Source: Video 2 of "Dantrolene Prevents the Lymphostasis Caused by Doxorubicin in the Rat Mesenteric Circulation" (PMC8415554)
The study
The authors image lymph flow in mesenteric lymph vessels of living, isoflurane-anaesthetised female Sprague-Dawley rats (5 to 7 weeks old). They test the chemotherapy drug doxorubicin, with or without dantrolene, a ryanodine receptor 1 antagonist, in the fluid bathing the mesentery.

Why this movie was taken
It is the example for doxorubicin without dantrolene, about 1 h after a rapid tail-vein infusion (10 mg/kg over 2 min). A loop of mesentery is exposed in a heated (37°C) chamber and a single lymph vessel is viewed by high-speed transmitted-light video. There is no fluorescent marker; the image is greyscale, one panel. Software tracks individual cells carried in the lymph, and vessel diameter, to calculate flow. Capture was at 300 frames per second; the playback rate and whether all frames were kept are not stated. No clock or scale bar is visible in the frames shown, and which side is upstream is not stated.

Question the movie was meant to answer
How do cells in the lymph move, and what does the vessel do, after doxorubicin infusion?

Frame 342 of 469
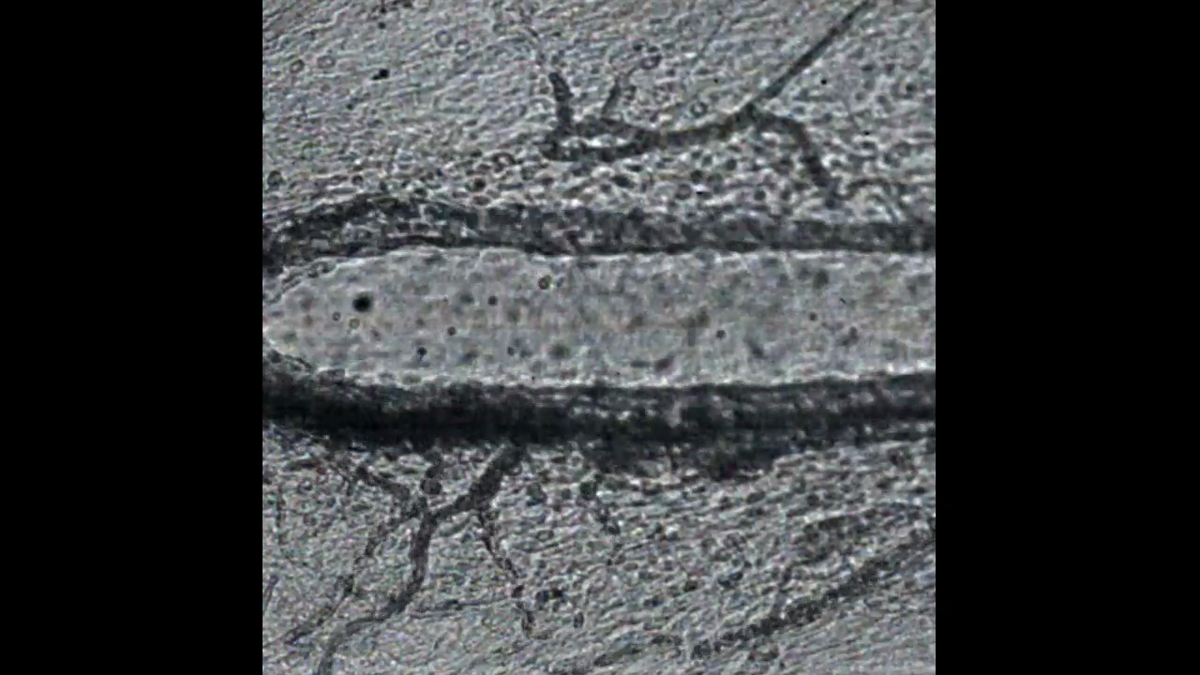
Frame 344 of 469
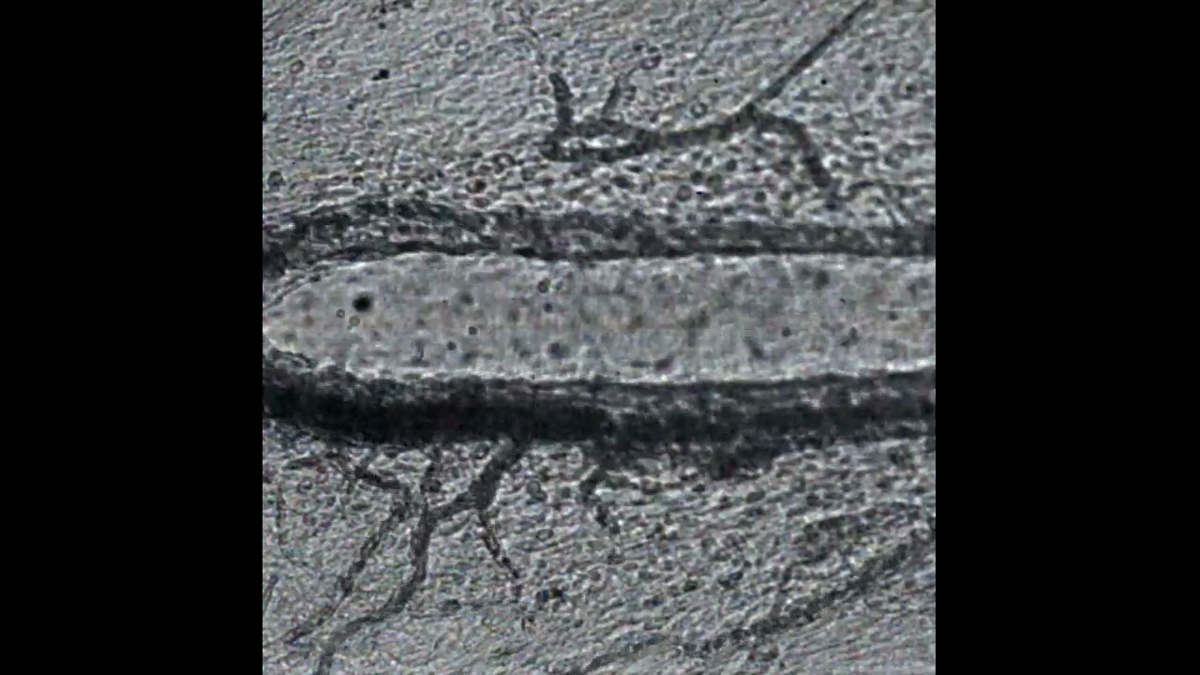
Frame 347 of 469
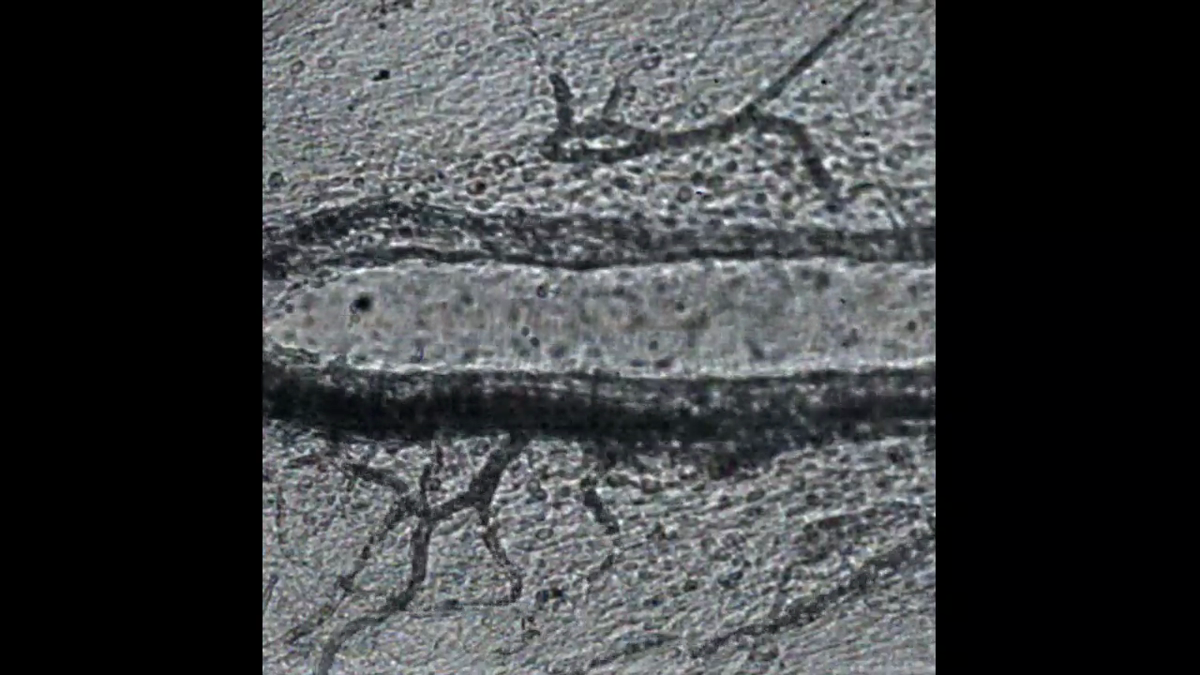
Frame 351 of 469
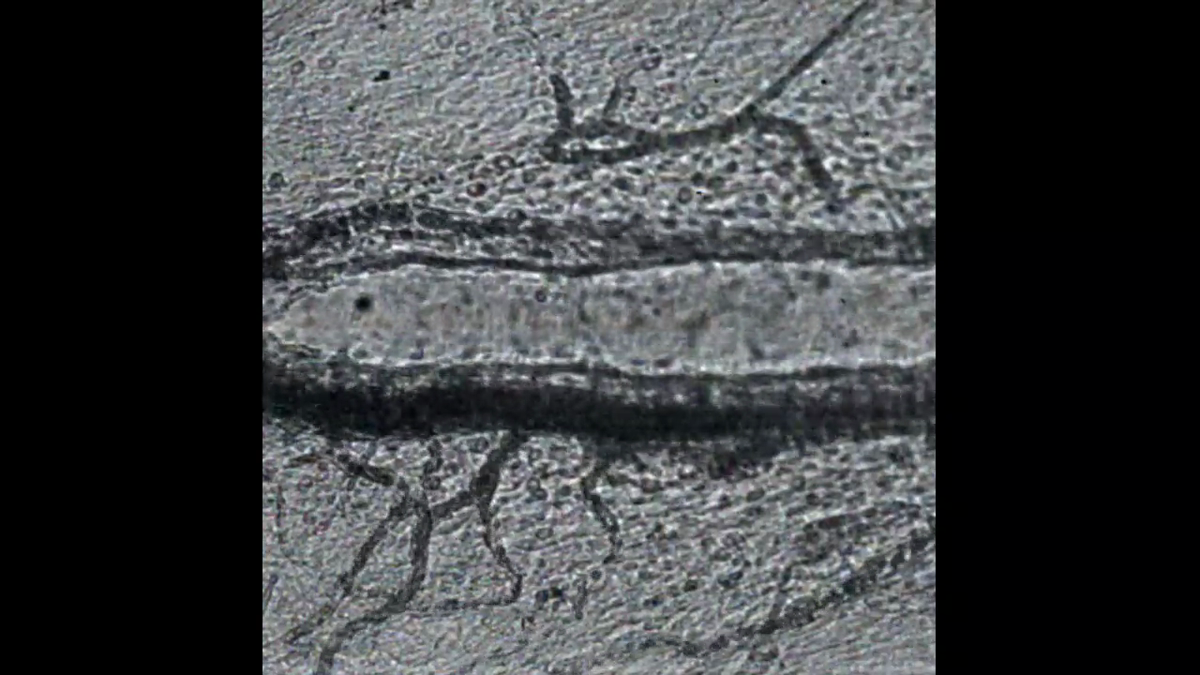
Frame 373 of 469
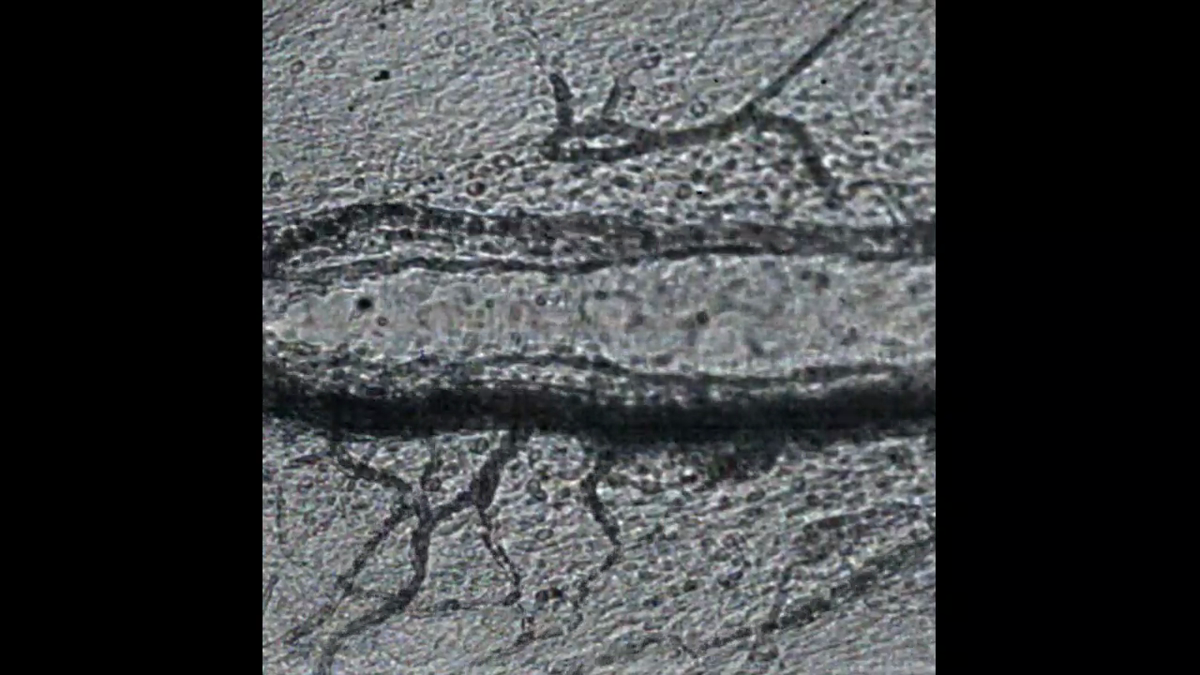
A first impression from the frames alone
The order of events hints that each beat may spread from the outflow side back toward the inlet, against the lymph flow. Frames show, in the second beat: a backward slip of all cells (about 335-338), local narrowing from about 339, inflow from behind only from about 348, and the far stretch reopening before the waist. The first beat shows a brief fall-back, then narrowing from about 83, inflow from about 90 and the same far-to-near relaxation. Inference: a segment ahead may contract first and push lymph back, this segment next, and the segment behind last, its contraction forcing the inlet open. This single explanation joins observations the notes treat separately. Lymphatic contractions can conduct in either direction in other work. Local onset order is not resolved here, and the backslip could instead come from relaxation behind.

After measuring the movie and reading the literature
Lymph vessel beat spreads backwards against the flow
In one rat lymph vessel filmed after doxorubicin, both of the two recorded squeezes begin at the end the lymph flows towards and spread back to the inlet, which is known, ordinary behaviour for such vessels.

What cannot be tested comes first: the segments ahead and behind are outside the picture, so the full chain the reader proposed is unproven, and two beats in one vessel say nothing about doxorubicin. What can be tested is the order of closing inside the visible segment.

Collecting lymph vessels pump by brief squeezes that travel along the wall. Lymph here moves on average from left to right, so the tapered left end is the inlet. In 2 of 2 beats the wall begins to close at the right, outflow edge and last at the inlet: in beat 1 a one-pixel narrowing is reached at frame 82.2 on the right and 85.1 at the inlet. The gradient is -0.38 and -0.29 frames per 100 pixels and holds without the inlet taper and inside the right half alone. The lag is only two to three frames, so the method itself was tested: a simulated simultaneous squeeze gives essentially no gradient, even with the inlet stretched first, and injected gradients of either sign are recovered. The lower wall alone is less clear at a larger threshold.

Before each beat all cells slip back together, at 80-82 and 335-338. The inlet side is stretched by 1 to 1.6 pixels then, which fits fluid pressed from ahead better than suction from behind. Fast inflow from behind follows at about 90 and 348. Relaxation is only roughly far to near, because the extreme right end lags in beat 1.

Against the wider story, the control movie, apparently the same stretch by its small-vessel branches, also shows a backslip, yet its single beat runs the other way by onset (+0.25 frames per 100 pixels), with no order in the time of fastest closing. Backslip therefore does not mark a backward beat. The other two movies contain no squeeze to time.

The paper reports backward cell movement after doxorubicin; its diameter traces carry no position along the vessel, and I found no statement on wall direction. Backward waves are well known: the nearest paper opened finds them in most contractions of isolated rat mesenteric lymphatics, set by pressure, and cites an even mix in living rats; mouse vessels usually start downstream.

The finding is real but ordinary. A reversal of direction by the drug would be new, but one control beat against two drug beats cannot show it.

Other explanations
1. Relaxation or suction behind the inlet causes the backslip (about 20-25%). For: the slip starts before visible narrowing and its source is off-screen; a slip also occurs in control. Against: suction should narrow the segment, but its left two thirds widened. It would not explain the wall order.
2. All positions contract together and a mechanical effect delays the inlet (about 6%). For: the inlet is stretched just before it closes, and it tapers. Against: simulated simultaneous closing with an imposed pre-stretch gives at most -0.014 frames/100 px; the gradient remains in x=565-910 alone. The simulation does not model fluid pressure loading, so this is not fully closed.
3. Tracking, tissue-shift or compression artefact (about 3%). For: small lag, resting drift. Against: summing the walls cancels whole-tissue shift, two beats agree, injected slopes are recovered, the control gives the opposite sign.

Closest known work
Nearest: PMC12148206 (opened): ex vivo 3-4-valve rat mesenteric lymphatics; waves mostly retrograde (63-77%), switched by small pressure changes, elevated outflow pressure favouring retrograde. It cites in vivo rat mesentery (Zawieja 1993) as a 50:50 mix and mouse popliteal as 93% retrograde. Same: vessel type and backward wave. Differs: no doxorubicin, no backslip analysis.
PMC7600536 (opened): waves start more often downstream in mouse popliteal vessels in vivo; 7-10 mm/s. Differs: mouse, no drug.
PMC8930849 (opened): review by the source group; passages found on doxorubicin describe inhibited contractions and reduced flow, not direction.
PMC8415554 (source, opened): backflow of cells only.
Zawieja 1993, Crowe 1997 and Stolarz 2019 were not opened; known here only through citation.
Left as new: nothing about the phenomenon; only that it is seen in 2 beats after doxorubicin, with the opposite order in 1 control beat.

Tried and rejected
Whole-sequence edge tracking jumped between wall layers at some positions, so onset was re-measured by local registration. Velocity correlation over +/-40 px fails during the contraction itself because of wall motion and fast cells; x-t pictures and cell positions were used instead. Backslip as a specific sign of a backward beat: rejected, since control cells also slip back (-6 to -11 px/frame, frames 150-154) before an orthograde-looking beat. Control order by time of fastest closing: no order (slope -0.07, CI -0.58 to 0.50). Absolute conduction speed: not measurable. Neighbouring segments and any drug effect: not testable.

